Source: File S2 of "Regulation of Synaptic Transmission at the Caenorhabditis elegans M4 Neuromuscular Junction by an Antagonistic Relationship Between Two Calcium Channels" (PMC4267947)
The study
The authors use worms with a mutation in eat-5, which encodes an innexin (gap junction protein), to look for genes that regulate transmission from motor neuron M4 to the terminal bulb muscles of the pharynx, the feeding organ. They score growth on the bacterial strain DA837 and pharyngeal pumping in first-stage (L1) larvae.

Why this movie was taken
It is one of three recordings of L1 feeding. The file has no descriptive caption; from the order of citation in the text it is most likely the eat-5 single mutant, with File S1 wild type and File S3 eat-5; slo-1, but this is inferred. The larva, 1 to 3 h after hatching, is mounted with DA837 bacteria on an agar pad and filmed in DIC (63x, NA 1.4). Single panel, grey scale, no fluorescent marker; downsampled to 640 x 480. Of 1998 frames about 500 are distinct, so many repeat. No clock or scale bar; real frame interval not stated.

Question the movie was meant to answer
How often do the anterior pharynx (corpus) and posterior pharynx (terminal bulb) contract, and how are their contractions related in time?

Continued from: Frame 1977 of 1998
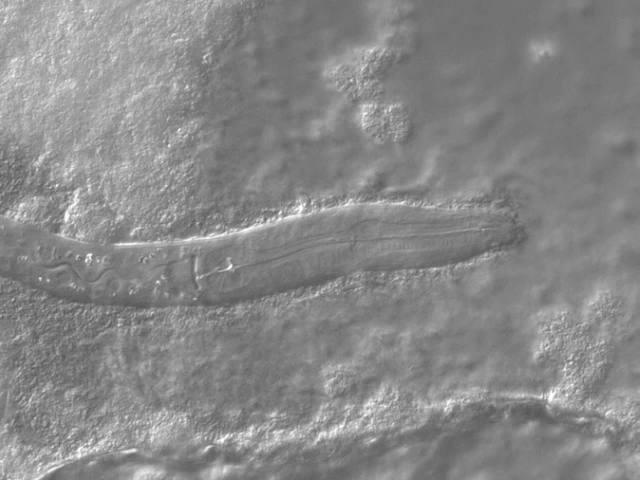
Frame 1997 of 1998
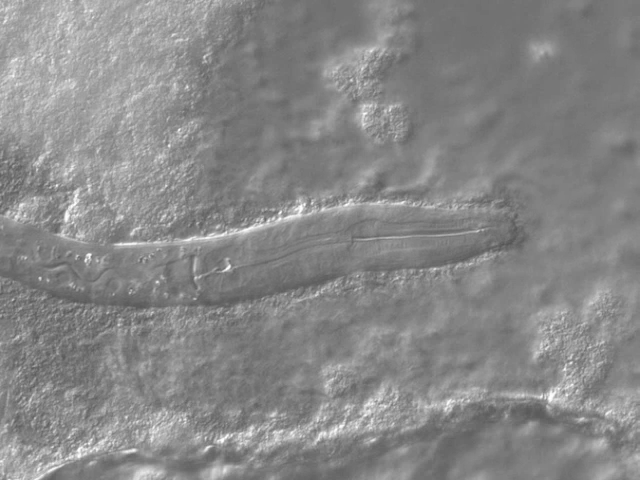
The corpus muscles fire one more pump just as the movie ends. The lumen stays a thin closed line through frame 1994 and by 1997 is open from the base of the mouth channel to the corpus–isthmus boundary. With few distinct images skipped, both the preceding rest, about 48 frames since the last pump, and the fast onset are secure. Opening along the whole corpus within about three frames suggests that its muscle cells are excited almost together, probably through gap junctions that do not need EAT-5 or through shared MC input.

The grinder has not turned, but this pump is caught at its start and the recording stops before a later terminal bulb response could show. The corpus led the bulb at 369 and 1461, so this one pump cannot be scored.

The nose stays straight as the corpus opens, so corpus contraction alone does not bend it.

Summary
The larval pharynx feeds by contracting radial muscles that pull its lumen open, then relaxing to expel liquid and retain bacteria. From other work, MC paces the corpus, muscle gap junctions spread excitation, and M4 drives isthmus peristalsis (PMC6499512) and also synapses on the terminal bulb.

Here the corpus pumps throughout, at least 64 times, at intervals of 12 to 64 file frames (median 28). Most openings last about one distinct image, roughly four file frames. The terminal bulb contracts only four times, at about frames 81–89, 373–381, 1265–1273 and 1465–1469, when the grinder visibly turns. Each time the anterior isthmus opens too, and as the bulb relaxes an opening passes back through the posterior isthmus: peristalsis. In the other pumps the opening stops at the corpus–isthmus boundary and the grinder stays still. This fits poor coupling between corpus and isthmus without EAT-5, with M4 input too infrequent or weak to compensate, but the genotype is inferred and M4 unseen. The nose bends and straightens whether or not the corpus is contracting, probably through head muscles.

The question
Largely answered in relative terms. The corpus contracts about sixteen times for each terminal bulb contraction (64 against 4; the last pump is cut off by the end of the movie). The corpus count is a minimum, because a pump can fit between images, and without a real time scale no rate per second can be given. Every bulb contraction falls within one or two distinct images of a corpus pump, so no bulb contraction is clearly isolated. The order varies: the bulb starts first at 1265 and probably at 81, the corpus at 369 and 1461. In the companion recording cited first, probably wild type, the grinder turned with every corpus pump examined closely, so the mismatch here is not a limit of the imaging. The cause, lost coupling or weak M4 transmission, is not shown.

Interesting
The bulb contracts only when the isthmus also takes part, and peristalsis follows all four times. In other work bulb contraction normally accompanies every pump and peristalsis follows about one in four (PMC4791602). Without EAT-5, isthmus and bulb may act as one rear compartment that fires when M4 does. The association is secure, though it rests on four events; M4's role is a guess. Imaging calcium in M4 and bulb muscle together, then ablating M4, would test it.

The two ends nearly coincide in all four events, yet either can lead. With corpus pumps this frequent, four coincidences by chance are unlikely but not impossible. Residual coupling in both directions, or shared neural input, could explain it. Confidence is low to moderate; high-speed calcium imaging along the pharynx of more animals would tell.

The corpus rhythm is only moderately irregular: intervals vary by about 38% of their mean, and neighbouring intervals are hardly correlated, so there is little sign of bursts. Slow stretches, as around 1093–1213, could reflect changing MC drive. Electropharyngeograms with and without MC would test this.

